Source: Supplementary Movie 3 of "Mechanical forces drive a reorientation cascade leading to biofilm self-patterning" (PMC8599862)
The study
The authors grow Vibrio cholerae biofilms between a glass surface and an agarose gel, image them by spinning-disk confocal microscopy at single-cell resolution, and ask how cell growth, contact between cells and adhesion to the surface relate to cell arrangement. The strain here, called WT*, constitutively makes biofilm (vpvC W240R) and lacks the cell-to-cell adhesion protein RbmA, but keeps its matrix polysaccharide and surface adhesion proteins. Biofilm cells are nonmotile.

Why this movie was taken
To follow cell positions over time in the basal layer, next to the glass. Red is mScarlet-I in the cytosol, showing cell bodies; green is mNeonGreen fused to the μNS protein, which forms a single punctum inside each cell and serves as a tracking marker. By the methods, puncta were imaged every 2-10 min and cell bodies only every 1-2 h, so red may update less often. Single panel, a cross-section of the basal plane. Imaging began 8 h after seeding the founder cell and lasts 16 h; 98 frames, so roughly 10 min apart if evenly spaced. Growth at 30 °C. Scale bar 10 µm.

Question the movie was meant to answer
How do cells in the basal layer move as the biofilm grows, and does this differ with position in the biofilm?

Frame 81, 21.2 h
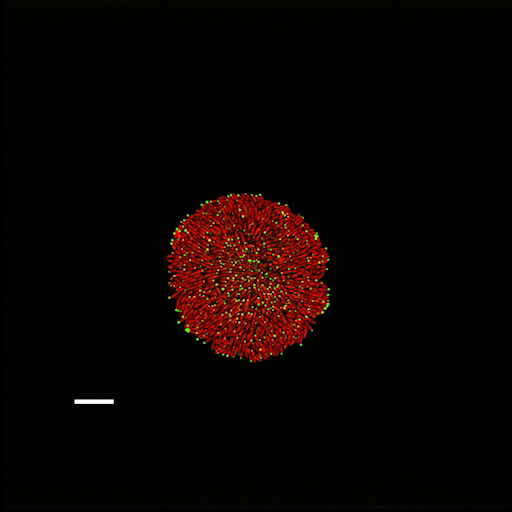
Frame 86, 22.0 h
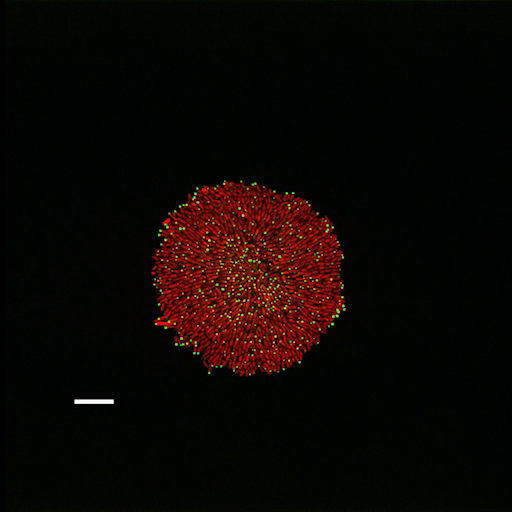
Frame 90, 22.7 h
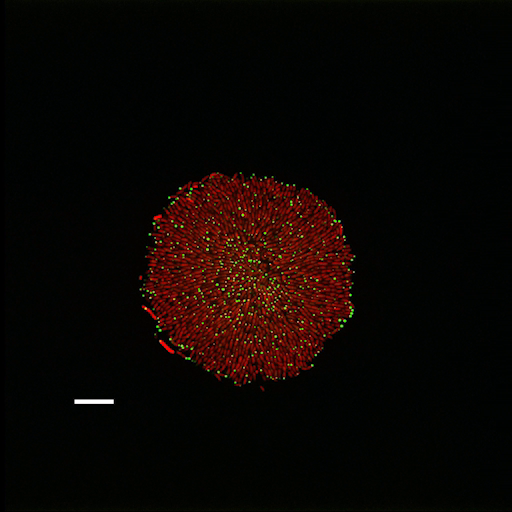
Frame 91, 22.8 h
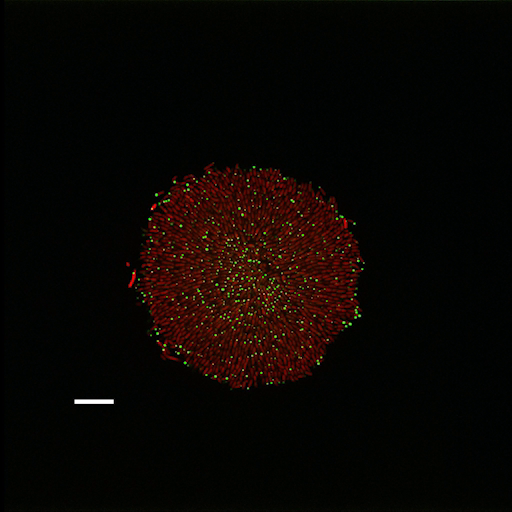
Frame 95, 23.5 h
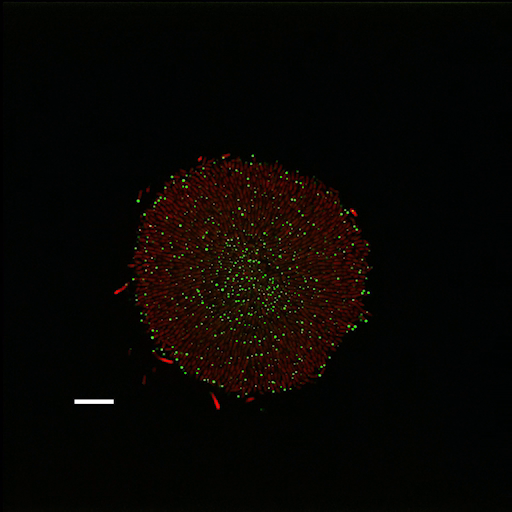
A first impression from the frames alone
Radial rods lying flat in the plane come to rest, so tilting alone does not explain the static zone. Seen: by 22-24 h rods well outside the short-profile core are still full-length and radial, yet their puncta move no more than about 0.2 µm per interval. Earlier, cells at such distances from the rim were moving. Known: V. cholerae cells in biofilm cores can stand up and direct growth upward. Inference: these flat cells either stop elongating, send daughters to upper layers, or are held by adhesion while growth outside them relieves the push. A growth-arrested but radially ordered zone would be a third region between core and ring.

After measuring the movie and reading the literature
Radial cells freeze behind the biofilm's growing rim
In this one cholera biofilm, most tracked cells 12-20 µm from the centre end up still while pointing outward; the source paper already shows this zone and puts it down to modest tilting, a cause the movie itself cannot test.

What cannot be tested comes first. The claim that flat rods come to rest needs tilt, elongation and daughter fate of the same cells. The movie is one plane, and my length measure failed its synthetic control. So "flat" and "full-length" stay unshown, and the cause of the stop is untested here.

What is seen, in one V. cholerae biofilm: cells next to the glass stop, from inside outward, while pointing outward. Over frames 90-96, 145 of 189 puncta at 12-20 µm were tracked through; 126 of the 145 moved less than 0.4 µm net, and 115 of those 126 lie where rods are within 30 degrees of radial. At 24-28 µm none of 35 tracked puncta rests. The mean outward step at 12-16 µm falls from 0.243 µm per frame (frames 60-65) to 0.008 (91-98). S is 0.53 at 12-20 µm at frame 88.

The claim is too early and too strict. Over frames 82-90 only 46 of 75 tracked puncta rest at 12-16 µm and 13 of 52 at 16-20. The cell-body pattern at 12-16 µm still drifts (correlation 0.74, then 0.65), and punctum counts at 16-20 µm fall from 115 to 84 over frames 88-97, unexplained. Frame intervals look uneven. Movie 1 shows a still interior inside about 9-12 µm but is too small to test this zone.

The reader's inference, that tilting cannot explain the still zone, is not supported. A rod tilted 30 degrees keeps 87% of its projected length and its radial direction (geometry). The paper plots n-perp squared of about 0.2-0.35 far outside the centre. The authors tell referees that n-perp above about 0.25 suffices to send offspring upward, so such cells keep non-zero S, and show material rising above a still basal layer. The text names a "frozen splayed core"; Fig. 2d,e and Fig. 4c,d show near-zero velocity where S is high.

Against that reading: median tilt is about 14 degrees at 15-20 µm, hardly above the rim's 13, and many cells have intermediate apparent growth. Growth arrest, or flat cells shedding daughters upward, is therefore not excluded, but those tilts are from another biofilm and no per-cell growth was found. E. coli colonies show a similar still interior (PMC6411370; PMC12106844).

Verdict: a real pattern, already in the source paper; a third, growth-arrested region is unsupported.

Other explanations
1. Flat cells that stop growing (a third, arrested zone): about 10%. For: pattern held in place; authors say the centre becomes nutrient limited beyond a size; tilt at 15-20 µm is close to the rim's. Against: 3D velocity shows material rising above the still layer. Needs a growth measure per cell: not run, no such data here.

2. Flat cells that grow and shed daughters upward without tilting, held by adhesion: about 10%. For: a check. Against: nothing decisive; not separable in one plane.

3. Artefact (drift, repeated red frames, mislinking, fading): about 5%. Red changes at every step, core drift is mostly ≤0.06 µm, the moving rim is recovered (0 of 35 resting at 24-28 µm). Loss of 23% of puncta from tracks at 12-20 µm remains unexplained.

Geometry (zero velocity inside a growth void; SI) is compatible with all of the first two and with the best explanation, and explains slow motion just outside the core.

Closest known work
PMC8599862 (source, opened) is the nearest: same strain, same zone, same explanation. Left as new: only per-cell counts of resting radial puncta, which add no new biology.

PMC6411370 (opened, passages): E. coli colonies, model with experiment; bottom-layer velocity vanishes inside a narrow outer annulus while a wider annulus keeps a radial in-plane orientation. Differs: no matrix, larger scale, this part simulated; its bottom layer keeps dividing.

PMC12106844 (opened, passages): E. coli colonies; radial expansion set by a peripheral zone of horizontal cells, interior verticalized, not by radial nutrient gradients. Analogy only.

PMC11271743 (Nijjer 2023): tried, not in the open collection, unread. PMC11695861: opened, keyword passages only, nothing relevant. PMC6426328 (Beroz 2018): seen as a citation, not opened.

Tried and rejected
Radial autocorrelation of red as rod length: 0.3-0.4 µm at all radii, below every synthetic radial-rod image (0.4-0.8), no power. Segmentation of Movie 1: 10-67 isolated cells per frame, too few and selected. First red-correlation mask removed the core, replaced by puncta discs. Punctum density as a tilt proxy: dropped, cells without a basal punctum are likely. My first statement that counts in the zone stay flat: withdrawn, they fall at 16-20 µm. My first statement that 12-16 µm is at rest from frame 82: narrowed, 46 of 75 tracked rest over 82-90. Movie 2: displayed frames too early to use. Drift and repeated red frames rejected as causes.

